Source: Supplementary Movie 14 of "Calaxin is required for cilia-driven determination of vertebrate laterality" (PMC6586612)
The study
The authors knock out Efcab1, the gene encoding calaxin, in mice and zebrafish. They examine sperm flagella, tracheal and ependymal cilia, the cilia of the embryonic node (Kupffer's vesicle in fish), and left-right asymmetry.

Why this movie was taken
It is part of the examination of cilia on the ventral surface of the node in mouse embryos at about E7.5. The text cites it for Efcab1-/- embryos; the caption itself gives no genotype, so this is likely but not printed. Excised node tissue was placed cilia side up in medium under a coverslip and filmed by differential interference contrast (40x or 60x objective). There is no fluorescent marker: grey, dark and bright tones are optical contrast only, and the background has probably been reduced by processing. Single panel; A, anterior (top); P, posterior (bottom); R, right (image left); L, left (image right). White scale bar, length not stated; frame interval not stated, no clock.

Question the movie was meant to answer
Are motile cilia present on this node, how many, and how do they move?

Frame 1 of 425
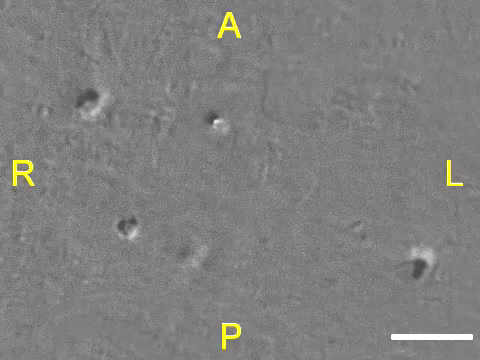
The node is a shallow pit on the ventral midline of the mouse embryo, lined by pit cells that normally carry one cilium each, seen here tip-on. In wild-type embryos many of these cilia rotate clockwise as seen from the ventral side. Because they tilt posteriorly, the sweep away from the cell surface moves fluid more effectively than the return sweep near it, driving leftward flow. Cilia of crown cells at the margin sense that flow, and left-sided Nodal signalling follows (PMC3866868). Outer-arm dyneins power the rotation by sliding the microtubule doublets, and calaxin is a calcium-binding protein associated with these dyneins. The movie therefore asks whether cilia can still rotate in a node that probably lacks it.

The best candidates for cilia are small: a slender mark with a dot beside it, anterior and medial to the posterior-left profile (the lateral site), and a fainter spot farther posterior and medial. Four compact dark-and-bright profiles, three on the right half and one posterior on the left, are much broader than these marks, up to a third of the scale bar, so they are more likely blebs or attached material; a fainter diffuse one lies near the posterior midline. If background subtraction has removed stationary structures, immotile cilia could be hidden, and one frame shows neither beating, direction nor speed.

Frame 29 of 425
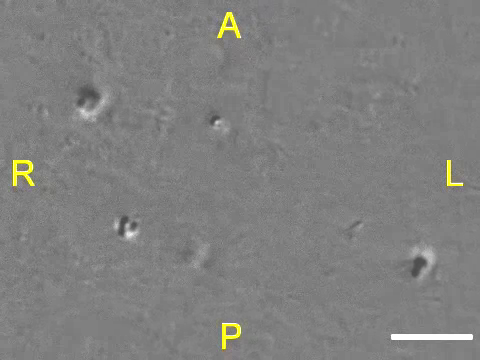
At least two of the node's cilia are already sweeping, both on the left half. At the lateral site the dot leaves the embryo's-left side of its place, passes posteriorly and ends medially beside the steadier slender mark, most of a clockwise turn. At the farther-posterior site a mark shortens into a sharp dot, slides posteriorly, then reappears as a streak toward the embryo's left, which runs counterclockwise. The steps from frame to frame are small and both marks keep to their places, as expected of cilia held by basal bodies while dyneins slide the doublets. A faint curved strand nearer the midline is visible early and then fades, perhaps a third cilium.

The large profiles hold almost the same orientation, apart from the posterior-right one, whose dark lobes slowly separate while a bright flank appears on the embryo's right. That slow, one-way change suits passive tilting, focus change or a bleb better than beating.

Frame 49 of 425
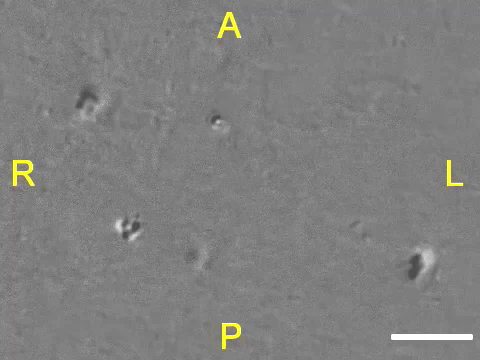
The node's two best-seen cilia complete about one more sweep each, now both counterclockwise in this ventral view, opposite to the wild-type sense. The farther-posterior cilium goes from a streak on the embryo's left to an upright streak anteriorly, then to a short bar medially and a spot posteriorly. At the lateral site the dot emerges medially, moves posteriorly and crosses to the embryo's left, so this site has changed its sense of turning since the opening frames. Dyneins evidently still bend both cilia, but the path is not a stable rotation; two overlapping cilia at the lateral site could also give a changing path.

The large profiles only reshape slowly. The dark bar of the posterior-right one breaks up as its bright flank widens, the posterior-left one lengthens along the anterior-posterior axis, and a pale centre opens in the anterior-right one. None of this repeats, so tissue relaxing under the coverslip, blebs or loose material explain it better than beating. No directed flow is evident.

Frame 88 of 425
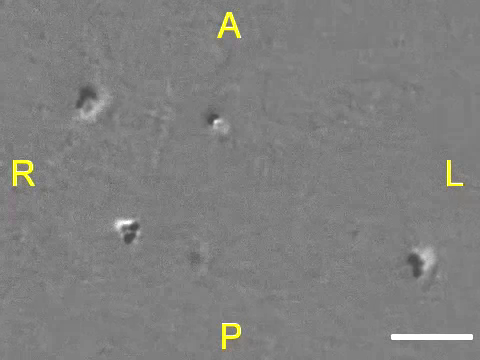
The node's left-half cilia keep sweeping, still counterclockwise overall. The farther-posterior cilium makes nearly two turns of roughly 20 to 25 frames each, stretching into an oblique streak anteriorly and toward the embryo's left, then shortening to a sharp dot and a spot posteriorly. The dot at the lateral site swings posteriorly and toward the embryo's left, then anteriorly and medially, at a similar but not identical pace, so the two cilia are not locked together. A dot also appears for several frames just left of the posterior midline, and the curved strand returns briefly; both are probably further cilia passing through focus. The small marks on the left side are therefore anchored cilia and not drifting particles, and none travels leftward.

The posterior-right profile's bright flank shifts from the embryo's right toward anterior while its dark lobes merge, and the posterior-left one shortens again. These are slow changes in place, at most part of a turn, which suits rocking blebs or attached material.

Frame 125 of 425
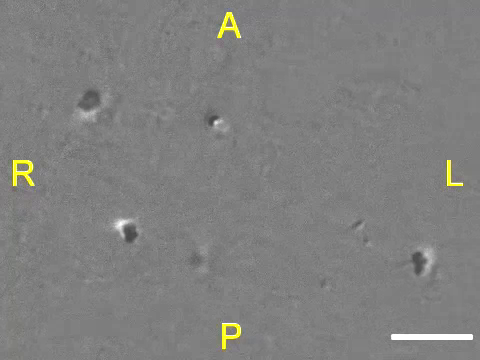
The farther-posterior cilium changes its sense of turning. It first goes from a bar on the medial side, through a dot, to a long oblique streak reaching anteriorly and toward the embryo's left. From there it lies toward the embryo's left, shortens to a dot posteriorly, reappears medially and then rises anteriorly again, which is clockwise, the wild-type sense. Its sweeps now take about 18 frames. At the lateral site the dot swings out toward the embryo's left and back beneath the slender mark more nearly along a line than around a circle, so no direction holds there. Working dyneins would produce both movements; a path that switches direction suggests that doublet sliding is not being coordinated steadily around the axoneme, although a cilium partly out of focus could look uneven.

The large profiles reshape only slowly: the anterior-right one's pale centre darkens while the posterior-right one's lobes merge. They look more like loose material or blebs than cilia.

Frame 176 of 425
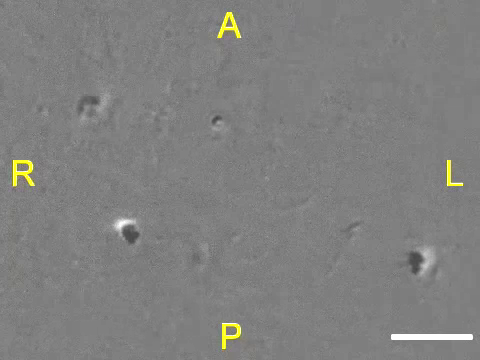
The farther-posterior cilium now rotates clockwise turn after turn, about 20 frames each. It repeatedly passes from a bar on the medial side to an anterior streak, a streak toward the embryo's left and a dot posteriorly. A cilium held by its basal body and driven by dyneins would do this. At the lateral site the slender anterior mark stays put while the dot swings more weakly for a time and then widens its sweep again, so the stroke size varies there as well as the path.

A faint curved strand appears closer to the midline late in the interval and stays about its place, probably another anchored cilium coming through focus; drifting material would have moved on. A small dot just left of the posterior midline also shows intermittently.

The large profiles stay in place and only fluctuate: the posterior-right one's dark lobes open and merge again, while the anterior-right and near-midline ones fade. That fits blebs or loose material jostling or changing focus. No particles show sustained leftward flow.

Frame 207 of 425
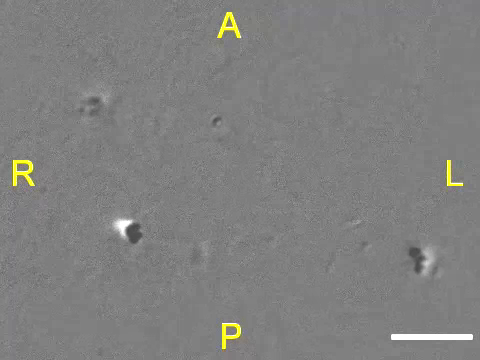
The node has several motile cilia on its left half, and its two clearest ones now turn in opposite senses. The farther-posterior cilium completes a clockwise turn in about 18 frames: a streak toward the embryo's left, a spot posteriorly, a bar medially, an upright mark anteriorly, then the streak again. Over the same frames the dot at the lateral site travels counterclockwise. Neighbouring wild-type nodal cilia share one sense of rotation, so this disagreement points to disturbed doublet sliding in at least one of them, or to two overlapping cilia at the lateral site.

The curved strand nearer the midline reappears repeatedly with changing tilt and strength, as a cilium held by its basal body would. A dot also returns just left of the posterior midline. If this is a calaxin mutant, calaxin loss has not abolished all motility.

The large profiles only fluctuate in place, with the anterior-right and near-midline ones fading again, so passive jostling or focus change still suits them. No sustained leftward flow is visible.

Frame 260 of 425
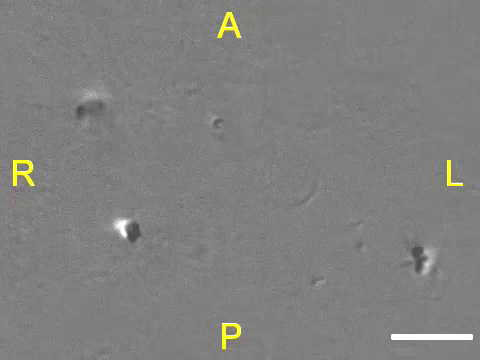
The farther-posterior cilium stops making clean turns and shuttles. It alternates between a long streak pointing anteriorly and toward the embryo's left and a short mark posteriorly and medially, with no consistent direction, although each round trip still takes about 20 frames. At the lateral site the dot also swings mainly along one oblique line. Dyneins are therefore still bending these cilia rhythmically, but a rotary beat needs sliding to pass in order around the nine doublets, and that order seems to lapse here.

A cilium just left of the posterior midline shows itself well, as a streak that shortens to a sharp dot, shifts about one place and fades. The curved strand returns near the end as an arc bowed toward the posterior-left.

The posterior-left large profile ends with thin medial and anterior projections, perhaps a trapped cilium or just debris. The anterior-right profile strengthens, and the near-midline one opens into a ring and dims again, while the posterior-right one hardly changes. No mark drifts steadily leftward.

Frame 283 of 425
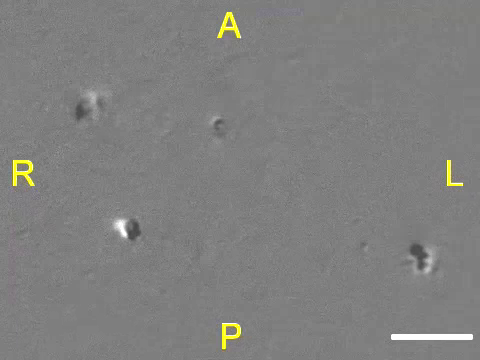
The farther-posterior cilium resumes clockwise turning and completes about one turn, from a bar on the medial side to an anterior streak, a faint bar posteriorly and the medial mark again, in a little under 20 frames. At the lateral site the dot moves the other way, counterclockwise, beneath a slender mark that is still present at first and then weakens. Each cilium dims for a few frames in every sweep, as its tilt or depth changes, so its brief absences belong to the stroke and do not mean that it has paused. Dyneins in the two cilia evidently keep working, without a shared sense of rotation.

The curved strand near the midline fades soon after the start and is at most faint afterwards; it may have left focus, or paused, with background subtraction hiding it. The anterior-right profile's dark part slowly splits in two and the other large profiles barely change, unlike beating. No leftward drift appears.

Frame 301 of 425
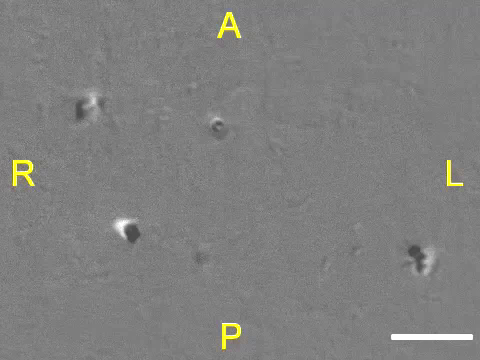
The node's two clearest cilia each make most of a turn, in opposite senses. At the lateral site the dot goes from the embryo's-left side to anterior, medial and then posterior, which is counterclockwise. The farther-posterior cilium goes from an anterior oblique streak to a transverse bar on the embryo's left, shrinks to a faint spot, brightens as a dot medially and swings anteriorly again, clockwise. A tilted cilium seen alternately side-on and more nearly end-on gives this alternation of streaks and dots, so dynein-driven sweeping about a basal body explains both. A very faint arc nearer the midline is probably the curved strand returning.

Near the posterior midline, the diffuse dark spot seen faintly at the start of the movie strengthens again and holds its place. That steadiness, unlike the left-half marks, suggests an immotile cilium, a bleb or out-of-focus material. The large profiles alter only subtly, the posterior-right one's lobes merging again, so passive change still fits. No mark tracks leftward.

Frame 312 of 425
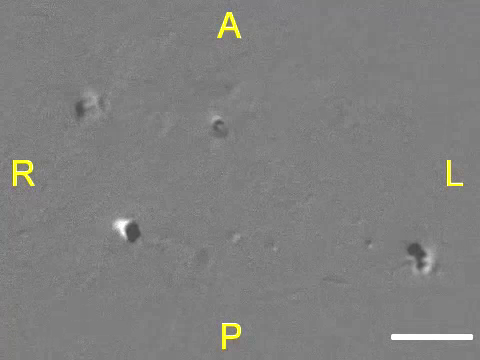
The node's left-half cilia sweep on without a break. The farther-posterior cilium continues clockwise, from an upright anterior streak to an oblique one and then a transverse bar on the embryo's left, so together with the preceding frames it completes a turn of about 20 frames. At the lateral site the dot slides along the posterior edge of its orbit toward the embryo's left, still counterclockwise. Bending or tilting about a fixed base explains both, because neither mark is carried away by flow. The curved strand nearer the midline goes from a faint arc to a nearly transverse line and a sharper arc, all around one place, before almost vanishing, which supports a cilium anchored by its basal body.

Small marks appear near the posterior midline, where the diffuse dark spot fades; they may be further cilia or debris. The large profiles barely change.

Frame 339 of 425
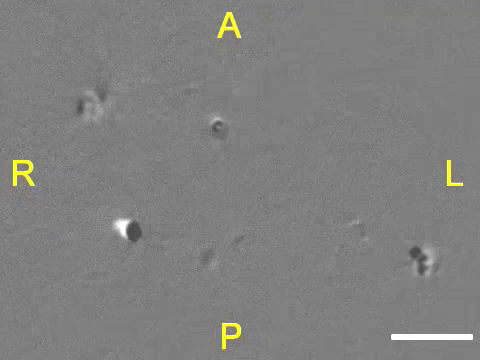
The node's left-half cilia keep their opposite senses. The farther-posterior cilium goes clockwise from a transverse bar to a spot posteriorly, a dot medially, a long anterior streak and a dot again. The dot at the lateral site travels anteriorly, medially and posteriorly and is back on the embryo's left after about 27 frames, a slower, counterclockwise turn. At the end a slender mark has returned on the anterior side of that site, and the dot lies close to it like a hooked line. The faint streak medial to them belongs to the farther-posterior cilium leaning anteriorly, so the pieces are two neighbouring cilia, or three, and not one arch.

Near the posterior midline, an oblique streak recurs at one place in the later frames, probably another cilium that is moving little. The diffuse spot beside it strengthens again, which suits something nearly immotile.

The anterior-right profile slowly gains a dark medial-anterior flank, unlike beating. No mark drifts steadily leftward.

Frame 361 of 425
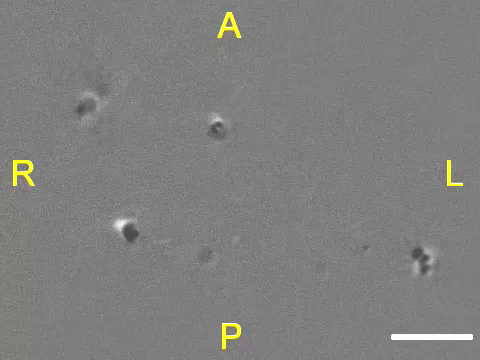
The lateral site turns clockwise again, after several counterclockwise rounds. Its slender anterior mark fades to short pieces, and its dot shifts toward the embryo's left and on posteriorly. The farther-posterior cilium first lingers for several frames as a long, slightly wavy streak reaching anteriorly, then shortens to a dot posteriorly and lies toward the midline before fading, also clockwise. Both cilia now share the sense known for wild-type nodal cilia, as if dyneins carry tilted shafts around their basal bodies, but the long pause in one posture and the change of sense show that neither beats steadily. The direction is unlikely to be an artefact of frame rate, because each step is a small part of a turn; only a beat nearly matched to the frame rate could mimic it.

The posterior-midline streak fades and recurs weakly, leaving its identity open. The diffuse spot and large profiles stay in place, and no mark drifts leftward across the node.

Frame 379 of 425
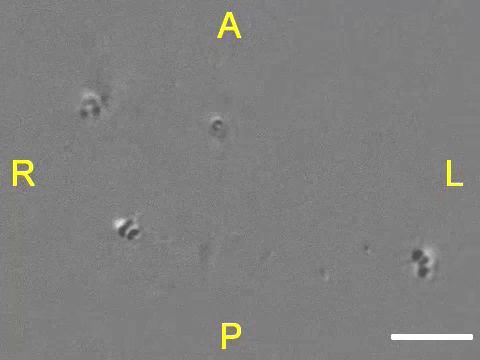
The cilium at the lateral site completes one clockwise turn in about 19 frames. Its dot moves medially along the posterior edge, fades as it swings anteriorly, then passes toward the embryo's left and returns posteriorly almost to its starting place. Dynein-driven doublet sliding, carrying a tilted cilium around its basal body, explains this closed path, and clockwise is the wild-type sense in this ventral view. A stroke of this kind would help push fluid leftward, but the same site turned the other way in earlier rounds, so its push would not be steady. Without the frame interval the turn cannot be given as a frequency.

The farther-posterior cilium also runs clockwise at first, from an anterior streak to one toward the embryo's left and a sharp dot, but then hesitates near the middle of its site. A mark reappears at the curved strand's site late on. Meanwhile the posterior-right profile's lobes part and the anterior-right one's centre pales without circling, as expected of passive material. If this is a mutant, some rotation persists without calaxin; leftward flow remains unshown.

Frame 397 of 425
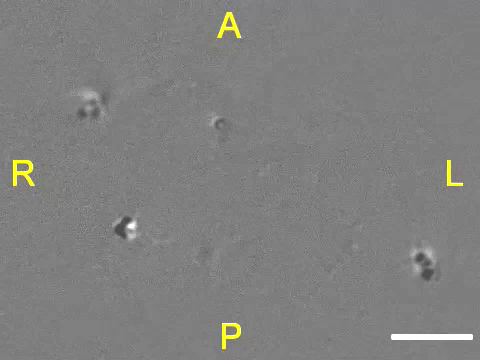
The cilium at the lateral site starts another clockwise sweep but does not finish it. Its dot moves medially along the posterior edge and swings anteriorly, then, instead of crossing to the embryo's left, drops back along the medial side, so the turn reverses partway. Dyneins still bend the cilium, but the sliding does not pass in order all the way round. The farther-posterior cilium shortens to a dot, dims as a streak on the posterior side, brightens medially and rises to an anterior streak, which is clockwise but less even than its best turns.

The posterior-right profile gradually exchanges its bright flank from the embryo's right to its left as its dark lobes merge, while the posterior-left one's bright flank shifts anteriorly. These differing changes argue against uniform focus drift and probably reflect loose material or blebs rocking in place. No mark tracks leftward.

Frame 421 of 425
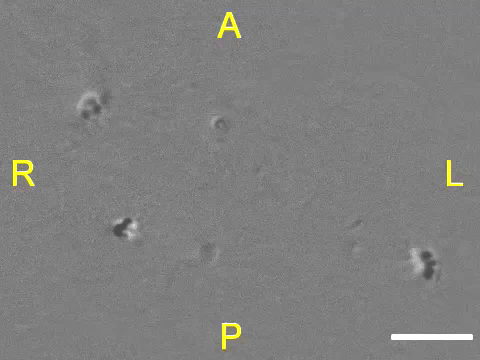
The farther-posterior cilium makes an orderly clockwise turn: an oblique streak on the embryo's-left side of its site shrinks to a dot posteriorly and medially, lies transverse on the medial side, fades, and reappears near its starting place. The turn takes about 20 frames, consistent with dyneins carrying a tilted cilium around its basal body. At the lateral site the dot goes the other way: it slides from posterior to the embryo's left, then anteriorly and medially until it lies beneath the slender mark, which has returned. This cilium has therefore switched back to counterclockwise, and the two neighbours again disagree.

The midline strand reappears as an arc bowed toward the embryo's left, and small marks near the posterior midline are probably a further cilium.

The large profiles only reshape in place. If this is a mutant, a few nodal cilia still move without calaxin, but not with one steady rotation; immotile neighbours may be hidden, and leftward flow remains unshown.

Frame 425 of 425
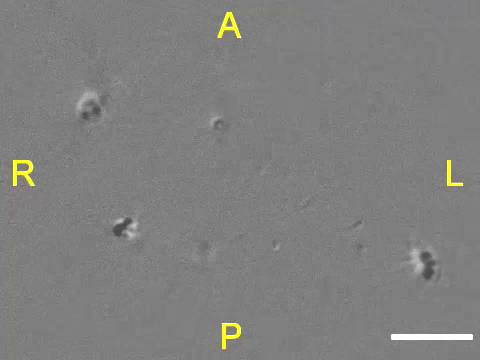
The node ends with a few left-half cilia still moving. At the lateral site a slender streak dims, then sharpens again in place, while the mark just posterior to it turns from a faint streak into a compact dot. These small step-to-step changes suit dynein-driven bending that is slow relative to the frame rate. Because the slender mark holds its place while the dot beside it orbits, they may be two cilia, or the lower and upper parts of one bent cilium.

Nearer the posterior midline a dot appears abruptly and changes shape, at a place where one has come and gone before, and a faint oblique streak strengthens at the midline strand's site; both are probably anchored cilia sweeping. The large profiles barely change. If this is a mutant, some motility survives without calaxin, but the movie settles neither the motile fraction, frequency nor leftward flow.

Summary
In the wild-type node, outer-arm dyneins slide microtubule doublets so that posteriorly tilted cilia rotate clockwise in ventral view and drive leftward flow, which marginal crown cells sense to set left-sided Nodal signalling (PMC3866868). This node, probably calaxin-deficient, shows only a few small motile cilia, nearly all on the left half, and they move from the first frames to the last. Two are clear. The farther-posterior one takes about 20 frames per sweep and the lateral one about 24, each varying widely. Their sense of turning is not stable: the farther-posterior cilium turns counterclockwise until about frame 95, then mostly clockwise with a spell of shuttling around frames 207–260; the lateral one changes sense several times and makes a full clockwise turn at frames 361–379. A curved strand nearer the midline and one or two marks near the posterior midline are probably further cilia.

The four large profiles, broader than cilia, reshape in place throughout without ordered beating and are more likely blebs or attached material. No leftward transport is visible, but without suitable tracer particles flow is untested.

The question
Motile cilia are present, but few: two certain sites and about three probable ones. A companion node movie from the same paper, probably a control although its genotype is not known here, has about fifty moving sites. Most of the cilia sampled there turn clockwise, and the clearest do so throughout, in about 21–27 frames. The cilia here are thus not obviously slower, if both movies share a frame rate, but their paths are far less consistent. Small steps between frames make aliasing an unlikely cause. Frequency cannot be given without the frame interval; wild-type nodal cilia turn at about 12 Hz (PMC4894641). A later study by the same group states that nodal cilium formation is disrupted in the mouse calaxin mutant (PMC10139691), which would fit the sparse field, but background subtraction may hide immotile cilia here, so the movie alone cannot separate missing cilia from paralysed ones or, without a confirmed genotype, assign the defect to calaxin.

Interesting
1. The motile cilia cluster on the left half. Pit cells might differ in ciliation or dynein function, but tilt or focus could produce the same bias. Confidence is low. Counting motile and immotile cilia through the full depth of several genotyped nodes, then staining for acetylated tubulin and outer-arm dyneins, would test it.

2. Neighbouring cilia turn in opposite senses and change sense between turns. Calaxin stabilises outer-arm dynein docking, and its loss in zebrafish gives slower or irregular rotation (PMC10139691), so patchy dynein loss could let doublet sliding lose its order around the axoneme. Confidence is moderate that the paths are irregular, since overlapping cilia could confuse the lateral site, and low for the cause. High-speed imaging of single labelled cilia with calaxin rescue would test it.

3. Few cilia need not mean failed laterality. Mouse mutants with only two to six rotating nodal cilia still showed normal left-right patterning (PMC6124027), so a node like this could lie near the threshold, especially if its cilia turn unsteadily. Confidence is low, because neither flow nor the embryo's later asymmetry is shown. Tracking beads over the node and then scoring left-sided Nodal expression in the same embryo would test it.

